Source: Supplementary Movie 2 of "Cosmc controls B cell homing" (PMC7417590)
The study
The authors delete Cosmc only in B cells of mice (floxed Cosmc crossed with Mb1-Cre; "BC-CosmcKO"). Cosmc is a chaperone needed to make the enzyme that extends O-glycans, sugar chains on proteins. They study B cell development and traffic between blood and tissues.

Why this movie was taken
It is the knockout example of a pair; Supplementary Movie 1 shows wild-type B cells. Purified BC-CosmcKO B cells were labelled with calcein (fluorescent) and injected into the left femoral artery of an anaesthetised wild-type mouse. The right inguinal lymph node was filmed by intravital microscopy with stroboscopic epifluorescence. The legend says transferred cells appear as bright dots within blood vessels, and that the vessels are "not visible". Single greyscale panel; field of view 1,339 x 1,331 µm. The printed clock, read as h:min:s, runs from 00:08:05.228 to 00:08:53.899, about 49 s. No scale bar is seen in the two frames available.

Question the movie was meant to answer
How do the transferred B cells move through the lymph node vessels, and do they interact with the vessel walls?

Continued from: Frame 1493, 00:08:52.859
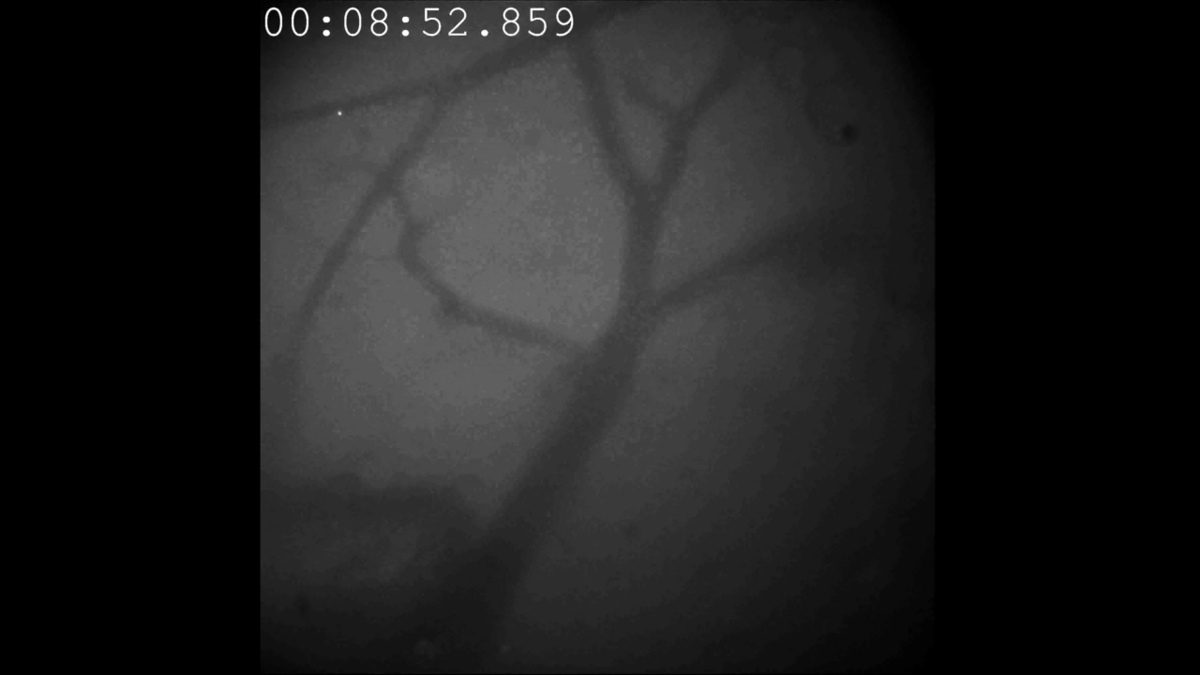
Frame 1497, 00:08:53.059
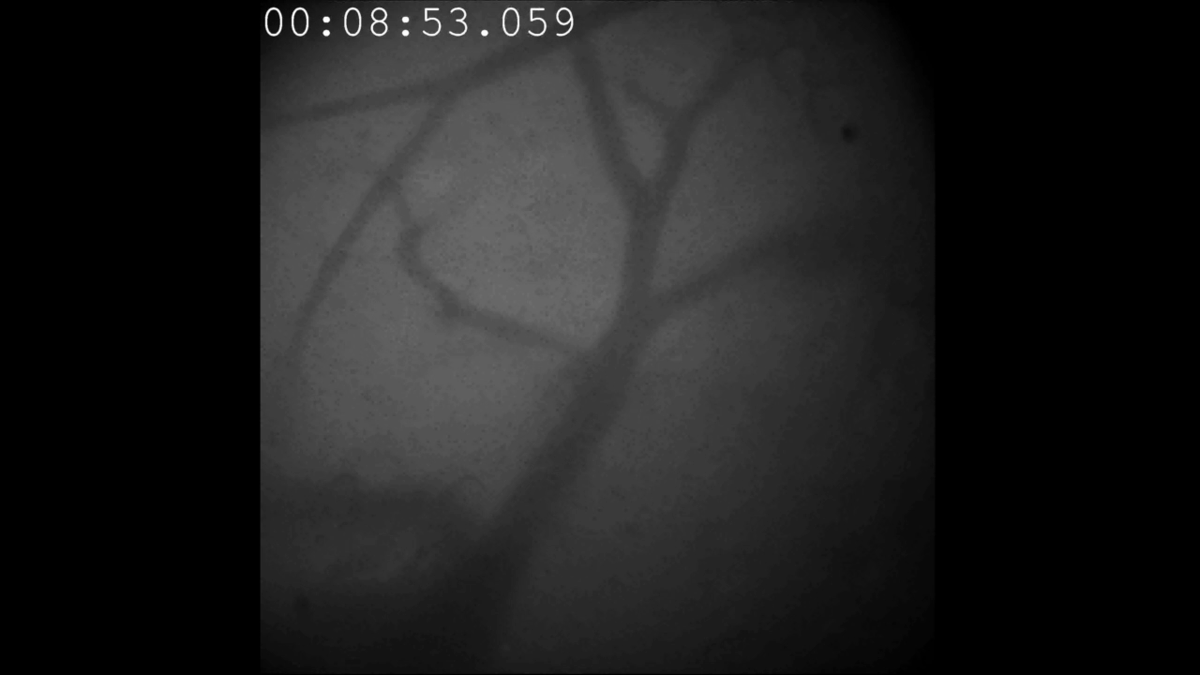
The B cell in the vessel above the curved tributary has been carried on, so it was in transit and not captured there. Its signal is gone 0.08 s after it was last seen and does not return, although the vessel is sharp. Earlier cells crossed this same vessel at about 2-3 mm/s, and this one was already moving at about 1.5 mm/s. At such speeds it would reach the dim edge of the node's lit surface in about 0.1 s. Fast flow of this kind leaves little chance for selectin bonds, and in other tissues arterioles support little or no leukocyte adhesion [PMC5438556].

The faint ring far down the trunk also disappears, as expected if blood carried that B cell the last roughly 50 µm out of view. The curved tributary stays filled with blood but empty of labelled cells, so these gaps between passages reveal nothing new about adhesion or Cosmc loss.

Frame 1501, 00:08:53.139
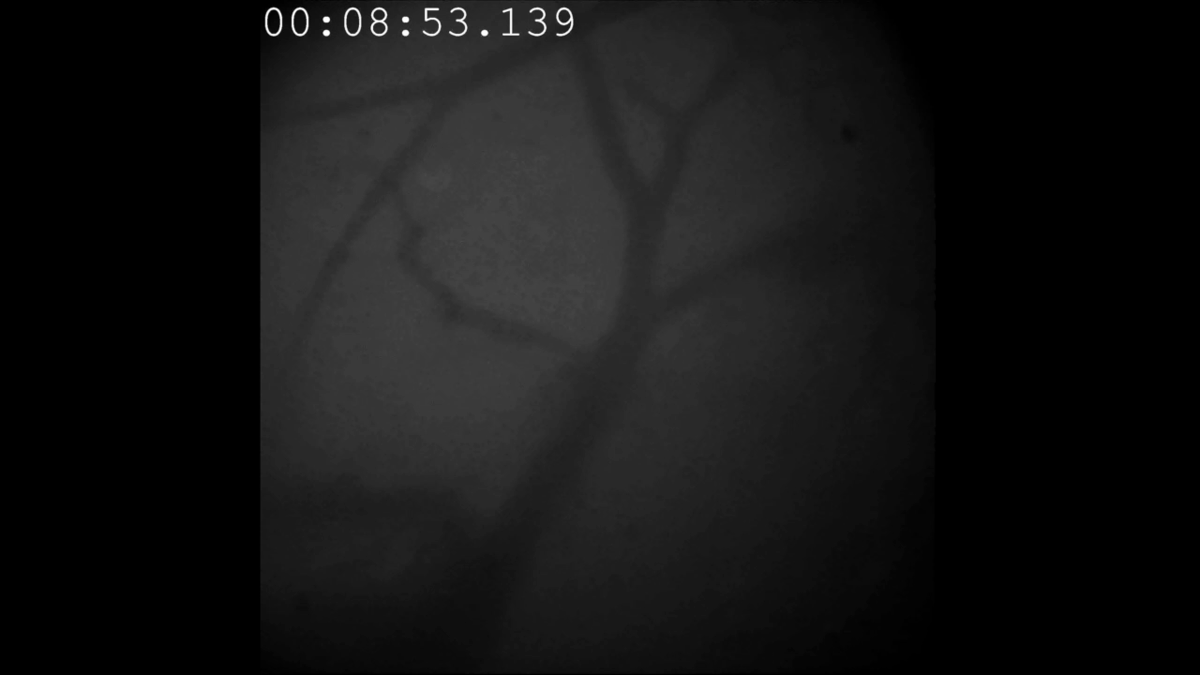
No calcein-bright B cell clearly rolls, sticks or passes through the node's vessels in this 0.08 s, and the venules keep their calibre and their dark column of blood. Tissue and vessels dim together, which is a change in illumination rather than calcein loss or a change in blood supply.

The gap is too short to say much about adhesion. A B cell at the slow cell's rolling-like pace would advance only about 2-3 µm, so a bright one would appear in both frames, whereas one carried freely would cover about 50 µm. Neither is seen, although a faint cell could be lost in the dim frame.

A weak, rounded glow persists in the tissue beside the upstream end of the curved tributary. At roughly 60 µm it is far wider than a B cell, so it could be a deep, blurred cell or a tissue feature, and I would not count it as an arrested or extravasated B cell.

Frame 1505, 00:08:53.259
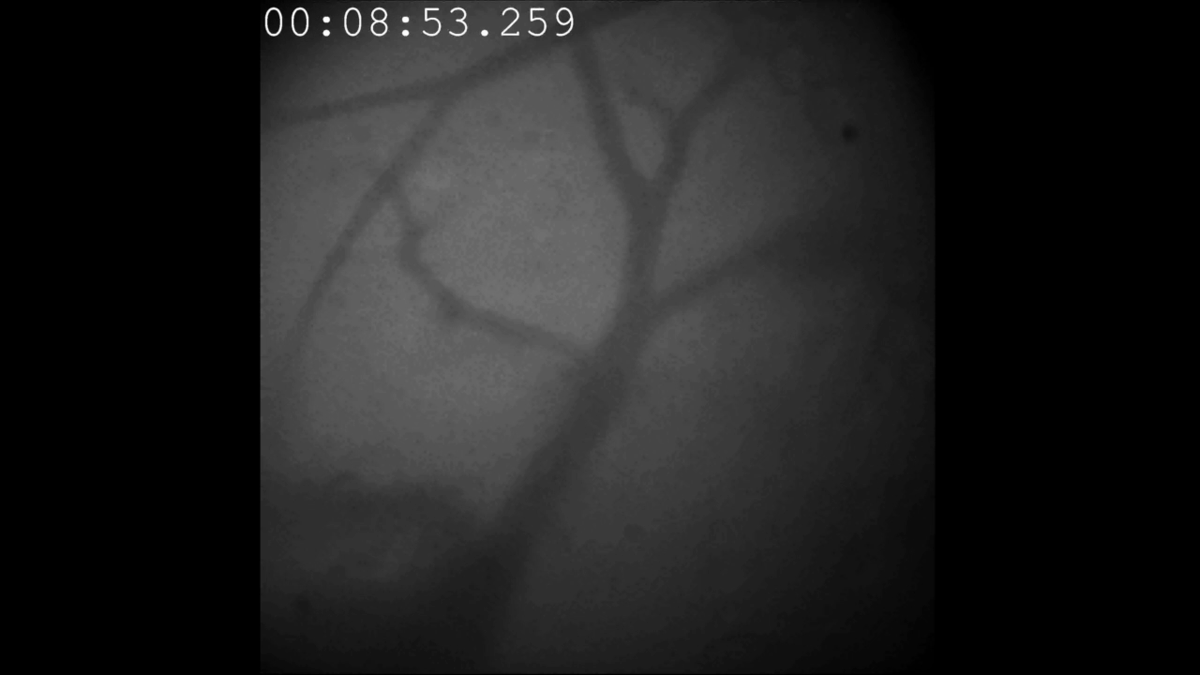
Still no transferred B cell clearly rolls, sticks or passes through the node's venules. With illumination restored, the vessels keep their calibre and blood content. A bright cell creeping at rolling pace would have moved only about 2-5 µm in 0.12 s and should be visible, so the chance that the dim frame hid one is now smaller. A freely carried cell could have travelled about 70 µm, but none is seen.

The curved tributary appears to meet the neighbouring vessel at its upstream end, but a thin vessel continues in line on the far side, so the two more likely cross at different depths. An earlier B cell also ran along the neighbouring vessel past this point without turning in. If they do not connect, fast arteriolar flow does not feed the tributary here. That leaves wall contact, local venular flow or a tight fit to explain the slow cell's stop-and-go travel.

The broad glow beside that junction stays in place but blends into the brighter tissue, so it remains poor evidence for an arrested or extravasated B cell.

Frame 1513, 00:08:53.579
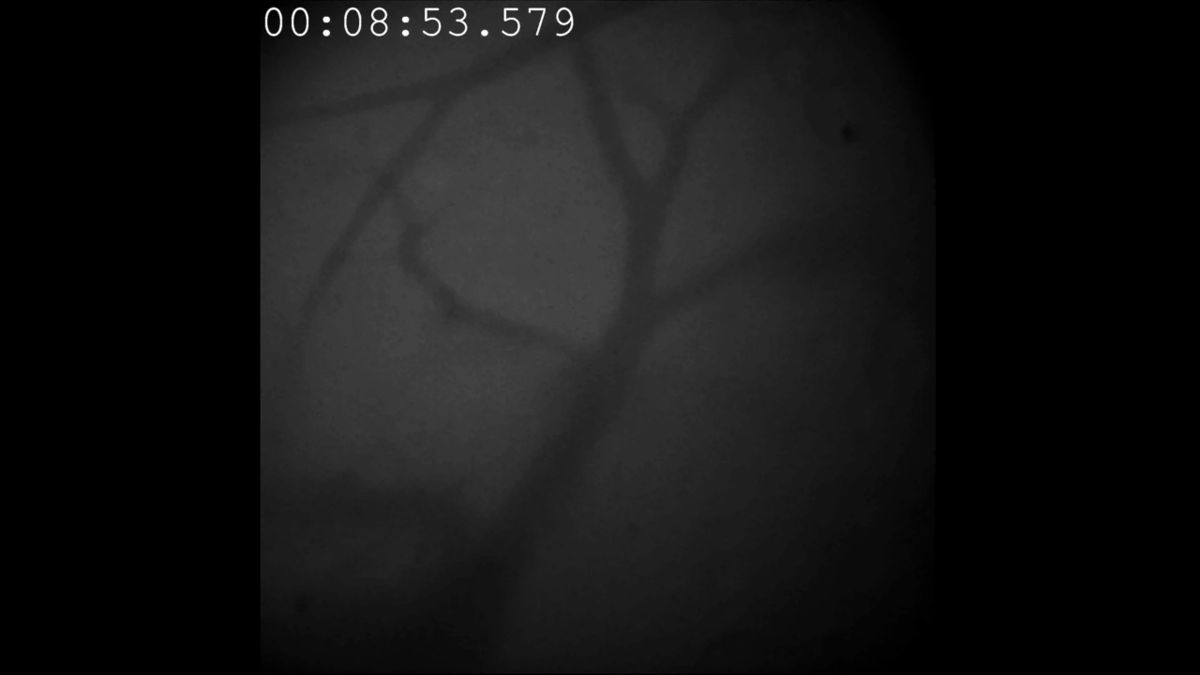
No transferred B cell visibly rolls, sticks or passes through the node's venules in this 0.32 s. A freely carried cell would need well over a second to cross the visible trunk, so a bright one should have been caught on the way. Brief specks scattered over tissue and vessels alike are image noise, not B cells.

The empty venules also say something about the earlier period. A B cell firmly held by LFA-1 would normally stay for minutes, and one that crossed the wall would remain beside the vessel, yet neither is clear here. Lasting capture in the well-resolved vessels is therefore unlikely, though a deep or dim cell could escape notice. In the wild-type movie, which shows the same vessel tree, bright cells stay in or beside this tributary and its upstream loop for over a minute. The contrast is suggestive, but so few cells enter the tributary here that chance could explain it.

The glow beside the curved tributary fades with the tissue, but weaker excitation would dim a deep calcein-loaded cell too, so its identity stays open.

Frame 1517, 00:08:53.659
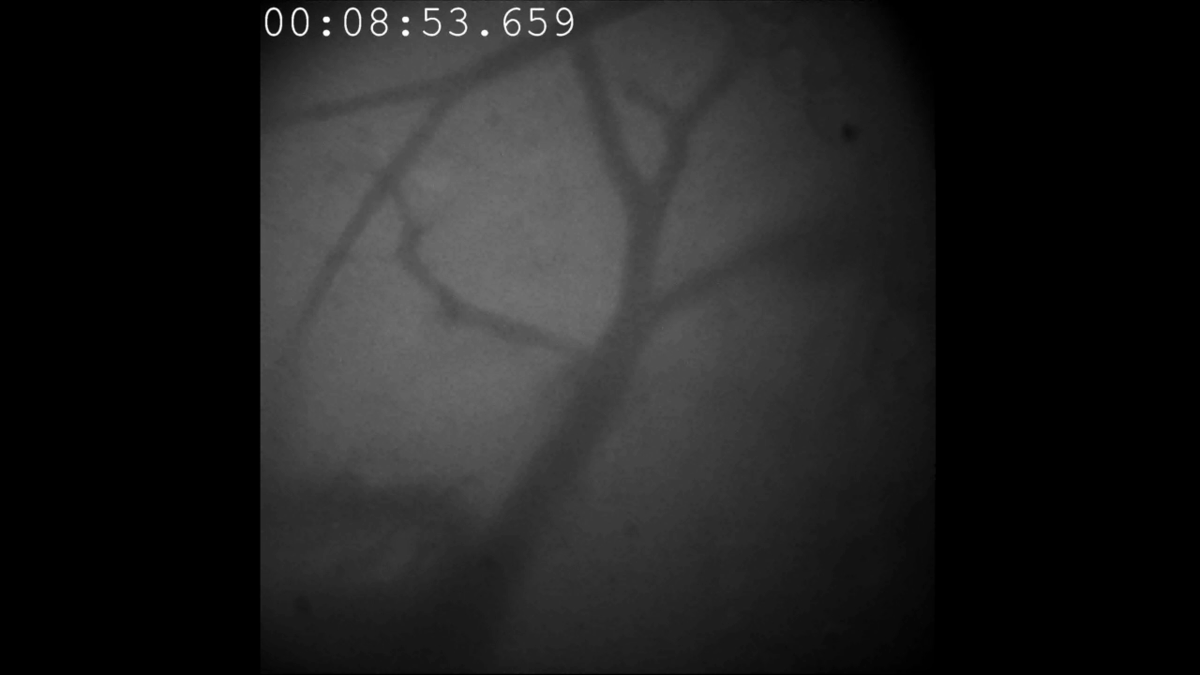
No transferred B cell clearly rolls, sticks or passes through the node's venules in these 0.08 s. The venules keep their calibre and dark column of blood, while tissue and vessels brighten together as illumination recovers.

The curved tributary's thin upstream end runs up to the neighbouring vessel and carries on beyond it, although both look sharp at once. They probably cross within the focal depth without joining, because a junction would not need a matching vessel on the far side. A small connection there cannot be excluded, and no cell is passing to show flow.

The weak glow beside that crossing returns in the same place. It has kept that place and much the same contrast with the tissue since the start of the movie, so it is neither a passing nor a rolling B cell. It could be lit tissue or a deep calcein-loaded cell already out of the blood, and it still cannot be counted as arrest or linked to Cosmc loss.

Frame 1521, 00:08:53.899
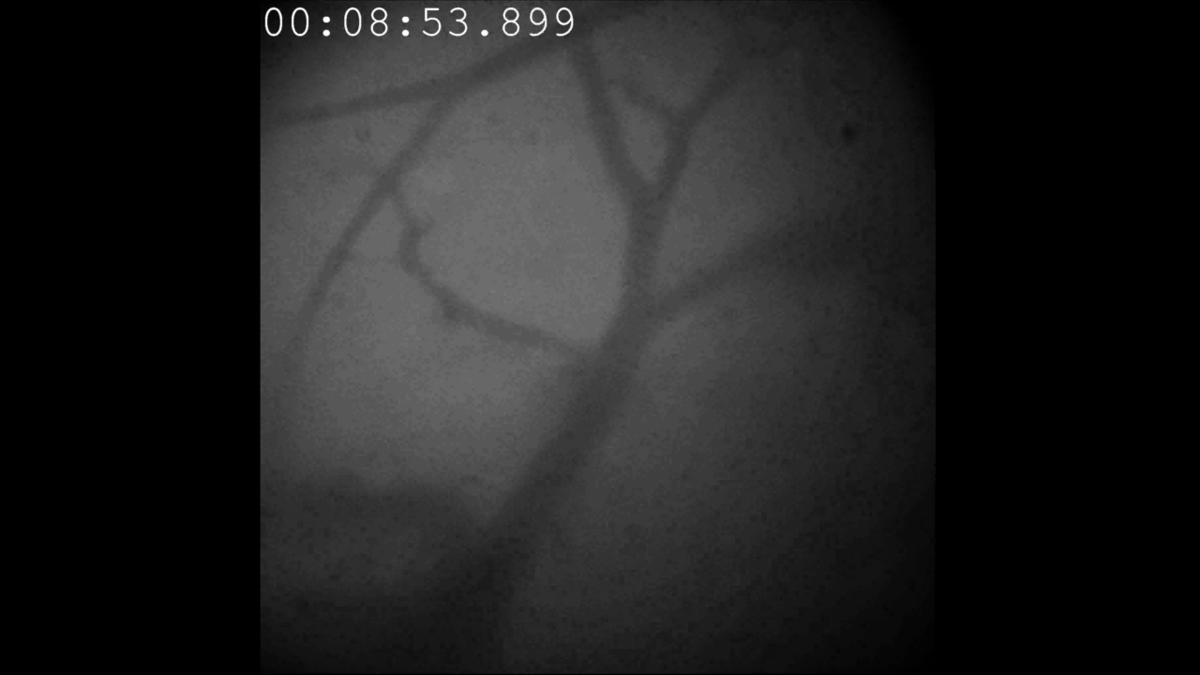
The movie ends with the node's venules full of blood and no calcein-bright B cell clearly rolling, stuck or in transit. Two specks flicker over the curved tributary and vanish within 0.12 s. A rolling cell would have remained there, and similar specks appear over tissue, so noise is likelier.

A hair-thin dark line, probably a capillary or small venule, now faintly runs from the tributary's bend to the neighbouring vessel. It continues on the other side, so it too probably crosses that vessel and brings blood to the tributary from elsewhere. The tributary therefore seems to collect from several small feeders, as expected of a postcapillary venule. The glow beside it again loses contrast as the tissue brightens, so it is still not a countable cell.

Overall, the movie shows one Cosmc-deficient B cell travelling slowly with repeated stops before blood swept it away through the trunk, others passing fast, and no lasting arrest. Selectin-like rolling is likely but unproven. Whether Cosmc loss reduces capture requires rolling and sticking fractions from many cells, compared with wild type.

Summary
B cells enter lymph nodes through high endothelial venules. L-selectin binds endothelial glycans and lets the cell roll, then chemokine-activated LFA-1 arrests it. Here only the injected B cells lack Cosmc; the host endothelium is wild type.

Blood outlines small venules draining into a broad trunk, and two faster vessels, probably arterioles, crossing near them. Between about 08:05 and 08:11 one B cell arrives fast through a microvessel and then creeps. Another comes down a side branch and nearly stops in the trunk, then moves on at about 200 µm/s. The slow cell stops at the entry to the curved tributary (about 08:13-08:16), at its bend (08:18.5-08:21.5), at a side stub (08:25-08:28.5) and near its mouth (08:34). It moves at roughly 15-60 µm/s between stops. Near 08:35.6 it accelerates into the trunk and is carried off at about 650 µm/s.

Other B cells pass down the trunk at roughly 450-750 µm/s, including one from 08:50.657 to about 08:52.9. Several cross the vessel above the tributary at about 1.5-3 mm/s. No B cell clearly passes or sticks after 08:53, and a faint glow beside the tributary, present throughout, remains unidentified.

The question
Partly answered. Cosmc-deficient B cells move in two main ways: fast transit carried by blood, and slow stop-and-go travel in a small tributary (08:11-08:35, including the stall at 08:21.158). The slow cell averaged about 25 µm/s over 29 s, close to published rolling speeds in this node [PMC5199197]. Its jump to nearly 500 µm/s inside the tributary suggests the wall had been holding it back. No stop lasted much over three seconds, far short of the 30 s used there to score sticking, and every stop ended in release.

The wild-type movie shows the same vessel tree, so it is a useful control. There, one bright cell beside the tributary's bend and one on its upstream loop stay put for over a minute. One cell moves along the tributary at about 50-65 µm/s, and another creeps at about 5 µm/s for over 10 s. Rolling-like contact therefore occurs with both genotypes, while lasting retention is seen only with wild type. Too few cells enter the tributary to say that Cosmc loss causes the difference. If both injections went into one mouse, some fluorescent cells in this movie could be wild-type leftovers.

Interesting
1. The slow B cell stops at an entry, a bend, a side stub and near the mouth, and wild-type cells linger in the same tributary. It may be high endothelium rich in ligand. Confidence in the location is high, in the cause moderate. Label high endothelial venules with MECA-79, track many cells, and block L-selectin.

2. The vessel above the tributary and its neighbouring branch carry cells at about 1.3-3 mm/s, faster than the wider trunk, and flow divides between them. They are probably arterioles. The tributary's small feeders continue beyond the branch, so they probably cross it without joining. Confidence is moderate. Image plasma dye in three dimensions and label arterial smooth muscle.

3. Most B cells cross the trunk untethered, yet one nearly stops there for most of a second beside the tributary's mouth and then moves at a third of the usual speed. About 600 µm/s in a vessel roughly 80-90 µm wide suggests wall shear of only tens per second, so high shear may not be what prevents binding. Scarce ligand or a midstream path could. Confidence is low, since depth and flow profile are unknown. Map ligand and velocity together, comparing wild-type and knockout cells co-injected in two dyes.

